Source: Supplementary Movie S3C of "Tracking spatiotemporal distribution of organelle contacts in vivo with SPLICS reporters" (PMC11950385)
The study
The authors use SPLICS, split-GFP reporters that become fluorescent where two organelle membranes lie close together, to film four kinds of organelle contact in zebrafish sensory neurons, Drosophila wing neurons and a mouse motor-neuron-like cell line.

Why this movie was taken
It belongs to the mouse cell set. NSC-34 cells were transfected with the short-range peroxisome-mitochondria reporter (SPLICS-S-P2A PO-MT), differentiated for 48 h with low serum and retinoic acid, and filmed live. Green is reconstituted GFP, and dots are read as contact sites. There is no other marker and no treatment being compared. It is a raw single-panel confocal recording (63x oil objective) of an axon. The methods give a frame interval of less than 6 s over 2 min; the exact interval is not stated. No clock or scale bar is visible in the frames shown. The caption gives only the movie number; the reporter is inferred from the matching figure panel order.

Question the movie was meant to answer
How do peroxisome-mitochondria contact sites behave over time along the axon, and do any of them change position?

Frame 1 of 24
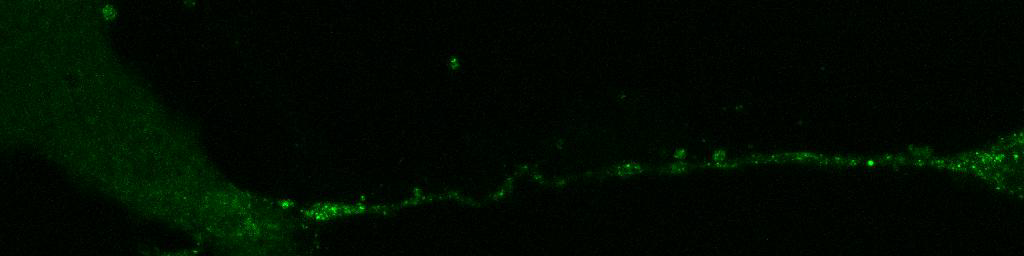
The NSC-34 cell, a motor-neuron-like line, has extended a thin neurite in which peroxisomes and mitochondria share a narrow cytoplasm. Both oxidize fatty acids and handle reactive oxygen species, and close apposition is thought to help them exchange metabolites. In neurons generally, kinesin and dynein carry mitochondria along microtubules, and peroxisomes can also move, so a contact could be carried along, stay anchored, or form and separate. SPLICS places one GFP fragment on each organelle, and fluorescence appears only where the membranes come within nanometres and the fragments join. Split GFP tends to stay joined once assembled, so the reporter shows location and movement better than rapid separation.

At the start, contacts already occupy the whole neurite as many small puncta, unevenly spaced. They crowd where the process meets the large, diffusely fluorescent cell and in the flared region at the opposite end, probably a soma or branch point; one especially bright punctum lies in the shaft near that flare. The large cell's haze has few distinct puncta, so it may be out-of-focus, nonspecific or autofluorescent signal rather than contacts. Without a second marker, neither the organelles' outlines nor the direction of the soma is certain. Following individual puncta will test whether contacts move.

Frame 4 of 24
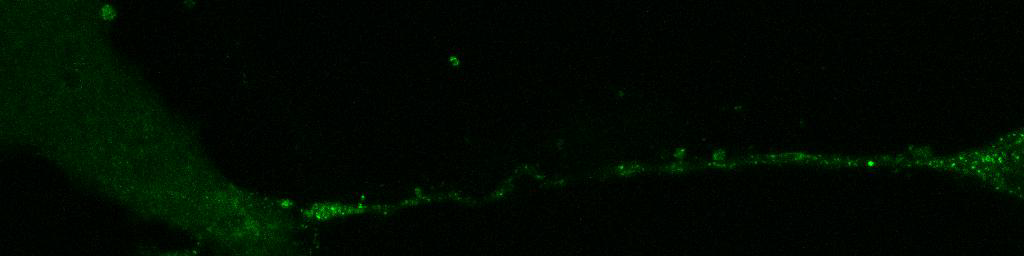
Over these three frame intervals, under 18 s, one contact in the middle of the neurite starts to move while its neighbours hold still. The brightest punctum of the mid-neurite cluster shifts toward the large cell by a little under two of its own widths, and a weaker contact at the cluster's edge stays in place, so the whole neurite has not slid. A motor pulling one organelle of the pair, or both together, would do this, but so short a move could also be jostling. The brightest shaft punctum and the crowd beside the large cell stay put, which fits docked or paused pairs. In other neurons most mitochondria and peroxisomes are not making long-range runs at a given time; about a tenth of each did so in cultured hippocampal neurons [PMC6307868].

The flared region is livelier: the pattern of small puncta inside it changes from frame to frame, while a punctum at its lower margin barely moves. Loosely held organelles probably jostle in this wider cytoplasm, though small focus changes and noise could add to the reshuffling. The puncta are too dense to follow individually, so neither directed transport nor new contact formation can be claimed there.

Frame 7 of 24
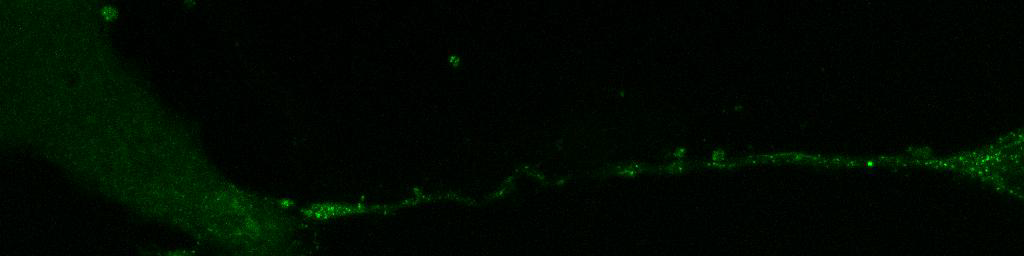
The mobile contact in the middle of the neurite reverses direction. It first moves farther toward the large cell, to the edge of its cluster, then within one frame interval appears nearly three of its own widths back along the lower side of the process, and goes on toward the flare. The neighbouring contact it is approaching does not move, so this is one organelle pair travelling rather than the neurite shifting. Switching between opposing microtubule motors, kinesin and dynein, would produce such a turn, though no motor is labelled and the large step at the turn makes its identity there an inference.

Most other contacts, including the brightest shaft punctum and the crowd beside the large cell, keep their positions for up to about 36 s since the start and are probably docked or paused.

In the flared region, the punctum at the lower margin again stays put while its interior neighbours keep changing pattern. At the neck, the brightest punctum appears to lie slightly farther toward the shaft after the first interval, then holds still. This could be a short hop by one contact, or two neighbours exchanging brightness through small focus changes, so directed transport remains unproven there.

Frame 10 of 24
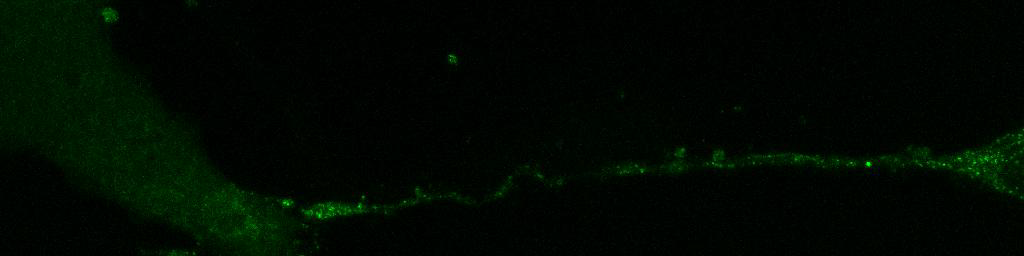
The mobile contact in the middle of the neurite now makes a steady run toward the flare. It advances in every frame interval, passes below a stationary neighbour, and comes out of its cluster into the sparser stretch beyond, covering nearly three of its own widths. Constant direction over successive frames, past a neighbour that stays still, is what motor-driven transport of a joined peroxisome-mitochondrion pair would produce; jitter or neurite movement would not.

The other shaft contacts remain docked or paused, up to about 54 s into the recording. The brightest punctum creeps toward the large cell by less than half its width, and a contact in the shaft between it and the middle clusters shifts slightly the same way, so this creep is probably shared by part of the neurite's contents rather than driven for one contact.

In the flared region, some contacts are more stable than the flickering pattern suggested. The neck punctum, one nearer the upper edge and one deeper inside can be followed with little displacement. Two bright interior signals fade into a finer speckle by the end. Because reconstituted split GFP separates poorly, that loss more likely reflects organelles leaving the focal plane, or noise, than contacts coming apart.

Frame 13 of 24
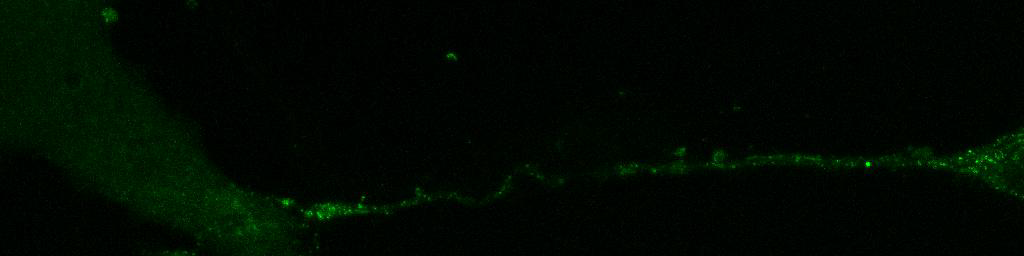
The mobile contact continues its run and is now alone in the sparse stretch between two mid-neurite clusters, where it is easiest to recognise. It covers about three more of its own widths toward the flare, two of them in a single interval of less than 6 s, and stays compact and bright. Its signal travelling intact suggests that the two organelles move as one unit. A lone fluorescent granule, such as a lysosome, could look the same without organelle markers.

Most other contacts stay docked or paused through about half the recording (under 72 s). The brightest punctum has hardly crept farther, and the crowd beside the large cell keeps its layout. A contact this persistent could be a long-lived tether, but assembled split GFP may itself help hold the two membranes together, so the reporter cannot tell us how long a natural contact would last.

In the large cell, the fine grain changes from frame to frame without puncta that can be followed, while a few brighter patches near the neurite persist. This supports reading most of the haze as diffuse signal rather than countable contacts. In the flared region, a contact at the upper edge strengthens and is sharp by the end. It may be a pair coming into focus or a newly formed contact; the interior still reshuffles.

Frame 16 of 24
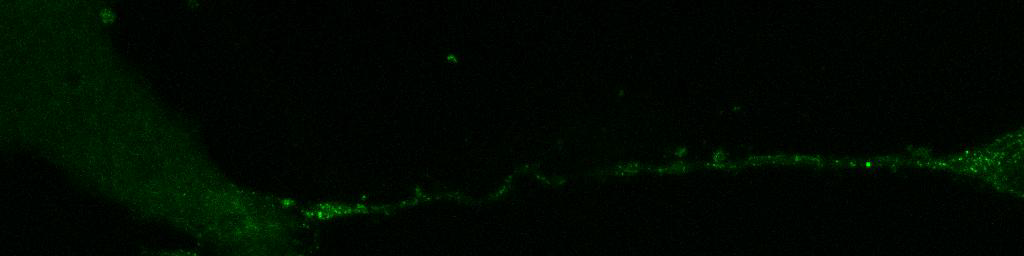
The mobile contact slows as it nears the next cluster along the neurite, adding only about one and a half of its own widths in three intervals. Since its turn it has travelled about eleven of its own widths toward the flare, in under 66 s. The slowing probably marks the transition from transport to docking or pausing. The other contacts along the neurite remain docked or paused, up to about 90 s into the recording; the brightest punctum shifts by a fraction of its width and returns, as a held pair jittering would.

Beside the large cell, the contacts form at least two stable groups. A small isolated cluster and the end of the neighbouring crowd keep a nearly constant gap, while the bright points inside the crowd change in relative strength. Peroxisomes and mitochondria are probably wobbling or turning slightly within a confined patch, although noise and focus could produce some of this.

In the flared region, the sharp contact near the upper edge is present in all four frames and moves by less than its own width. Its persistence makes noise an unlikely explanation, but cannot show whether it formed recently or came into focus.

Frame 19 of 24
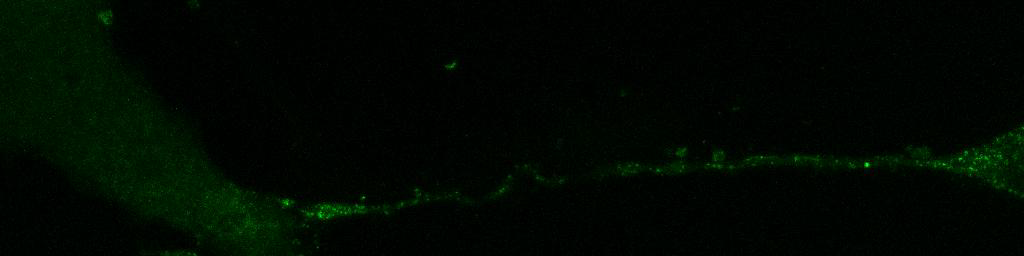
The mobile contact of the middle neurite has stopped. It slips back by less than its own width and then holds in the sparse stretch it had crossed, so the pair has probably docked or paused. A second contact, in the shaft between the middle clusters and the brightest punctum, now moves the other way, toward the large cell. It shifts by about two contact widths while a contact just below its starting place stays nearly still. A faint signal remains near the starting place, so a redistribution of brightness between neighbours cannot be fully excluded, but a short transported step is more likely.

The sharp contact near the upper edge of the flared region stays at the same spot in every frame of this interval, dimming, brightening and dimming again. A peroxisome-mitochondria pair held in place but wobbling through the focal plane would do this, although noise could contribute. The reporter's fluctuation is therefore not evidence of repeated contact formation and loss. The neck punctum and a short row along the lower margin also hold position, so this region probably contains more docked pairs than its changing interior speckle suggests.

The remaining shaft contacts are docked or paused, up to about 108 s, apart from a slight further creep of the brightest punctum toward the large cell.

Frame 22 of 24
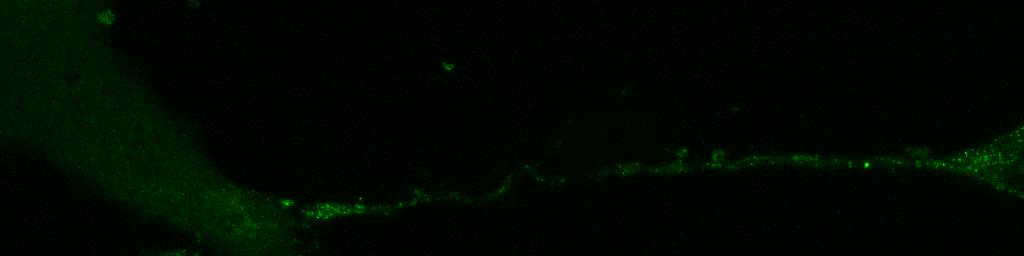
The second mobile contact advances again toward the large cell, by nearly two more of its own widths, and comes to lie almost above a slower neighbour. It crept for two intervals and then stepped, the stop-and-go pattern expected of an organelle pair that motors move intermittently. The first mobile contact stays parked where its run ended. The brightest shaft punctum, the groups beside the large cell and a small punctum just outside the crowd keep their places as the two-minute recording nears its end.

The flared region gives further evidence that flicker need not mean contact turnover. One punctum in its lower interior brightens sharply and then fades, but a weaker signal was already close by in earlier frames. A held peroxisome-mitochondria pair moving through focus would probably do this, although noise may contribute. The upper-edge and neck puncta stay in place. The small beads just shaftward of the neck change pattern back and forth without net progress, which suggests confined jostling rather than a motor-driven run.

A few rounded, hazy bodies lie beside the neurite and also stay put. They may be small side swellings or attached debris, so their diffuse signal should not be counted as contacts.

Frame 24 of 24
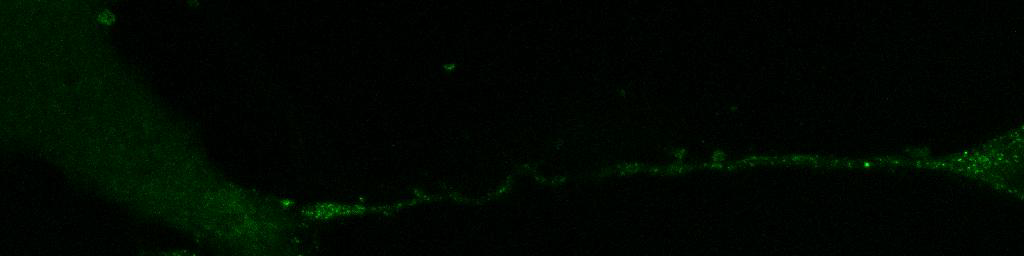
Both contacts that moved earlier are parked at the end of the two-minute recording. The first rests in the sparse stretch between the middle clusters, and the second stays beside the neighbour it reached. The brightest shaft punctum and the groups beside the large cell do not advance, and in the flared region the neck punctum and the lower-margin row keep their positions. The upper-edge contact strengthens again at the same spot in the last frame, as expected of a docked pair drifting through focus rather than a contact being rebuilt.

For the movie's question, most contacts that can be followed persist in place, but a few change position. One made a clear run toward the flare after reversing, and another moved in steps toward the large cell. Their peroxisomes and mitochondria probably travelled as joined pairs between pauses, while most others were anchored or paused; the reporter cannot show which motor or anchor acted. Crowded or dim contacts could have moved unnoticed, and fast runs could fall between frames. Stable split-GFP pairing may also prolong contacts, so persistence cannot be taken as their natural lifetime.

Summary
SPLICS fluoresces where a peroxisome and a mitochondrion lie within nanometres of each other, joining two GFP halves. In this NSC-34 neurite, contacts already fill the process at the start, crowding beside the large hazy cell and in the flared region at the other end. Most keep their order and spacing for about two minutes, but at least one clearly travels. A bright contact in the middle of the neurite moves toward the large cell through frame 5, reverses, then runs toward the flare until frame 16, covering about eleven of its own widths in under 66 s past a neighbour that stays still. It then parks. From frame 16 to frame 22, a second contact nearer the flare moves in steps toward the large cell by almost four contact widths.

In the flared region, a contact near the upper edge sharpens by frame 13 and then dims and brightens without moving away, probably by wobbling through focus. Signal across the field falls by about a quarter over the recording, in the hazy cell as well as the neurite. Bleaching probably explains this, so gradual fading should not be read as contact loss.

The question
Yes: contacts persist along the neurite, most hold position, and a few move. The mid-neurite run is the clearest case, because the contact can be recognised in almost every frame and crosses a sparse stretch. The second is probable, since a faint signal remains near its starting place. The two moved in opposite net directions, and the first also reversed, which fits bidirectional transport on microtubules with pauses. The pattern resembles cultured hippocampal neurons, where about a tenth of peroxisomes and of mitochondria make long-range movements [PMC6307868], and another SPLICS study, where small ER-mitochondria contacts were highly dynamic while some larger ones were very stable but not static [PMC7699637]. No motor, microtubule or second organelle marker is shown, and there is no scale. Crowding, focus changes and intervals of several seconds could hide other moves. Split GFP hardly dissociates once joined [PMC7714769], so persistence is not natural contact lifetime.

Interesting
The travelling contact stays compact and bright through its run, which suggests that the pair moved as a unit, although split GFP may have held it together. A mobile autofluorescent granule is an alternative. Confidence in the movement is high, and in its identity moderate. Separate peroxisome and mitochondrial markers, with faster imaging with and without nocodazole, would test both.

The brightest contact ends somewhat less than its own width nearer the large cell, mainly between frames 7 and 19. Several other contacts in the same part of the shaft creep a similar distance in that direction, while the side bodies stay almost fixed. This is more like slow drift or stretching of the neurite's contents than transport of one contact. A membrane and a microtubule marker would help separate these.

Contacts crowd persistently where the neurite meets the large cell, while the kinked middle stretch is sparser. Organelles may accumulate there, or more of them may be paired, and focus may contribute. Organelle markers in z-stacks would give contacts per organelle.

The large cell has strong haze but few distinct puncta. It may be mostly out of focus, autofluorescent, or carrying nonspecific reporter signal; I am unsure which. Untransfected controls, spectral imaging and a z-stack would distinguish these, and would show whether the neurite belongs to that cell.

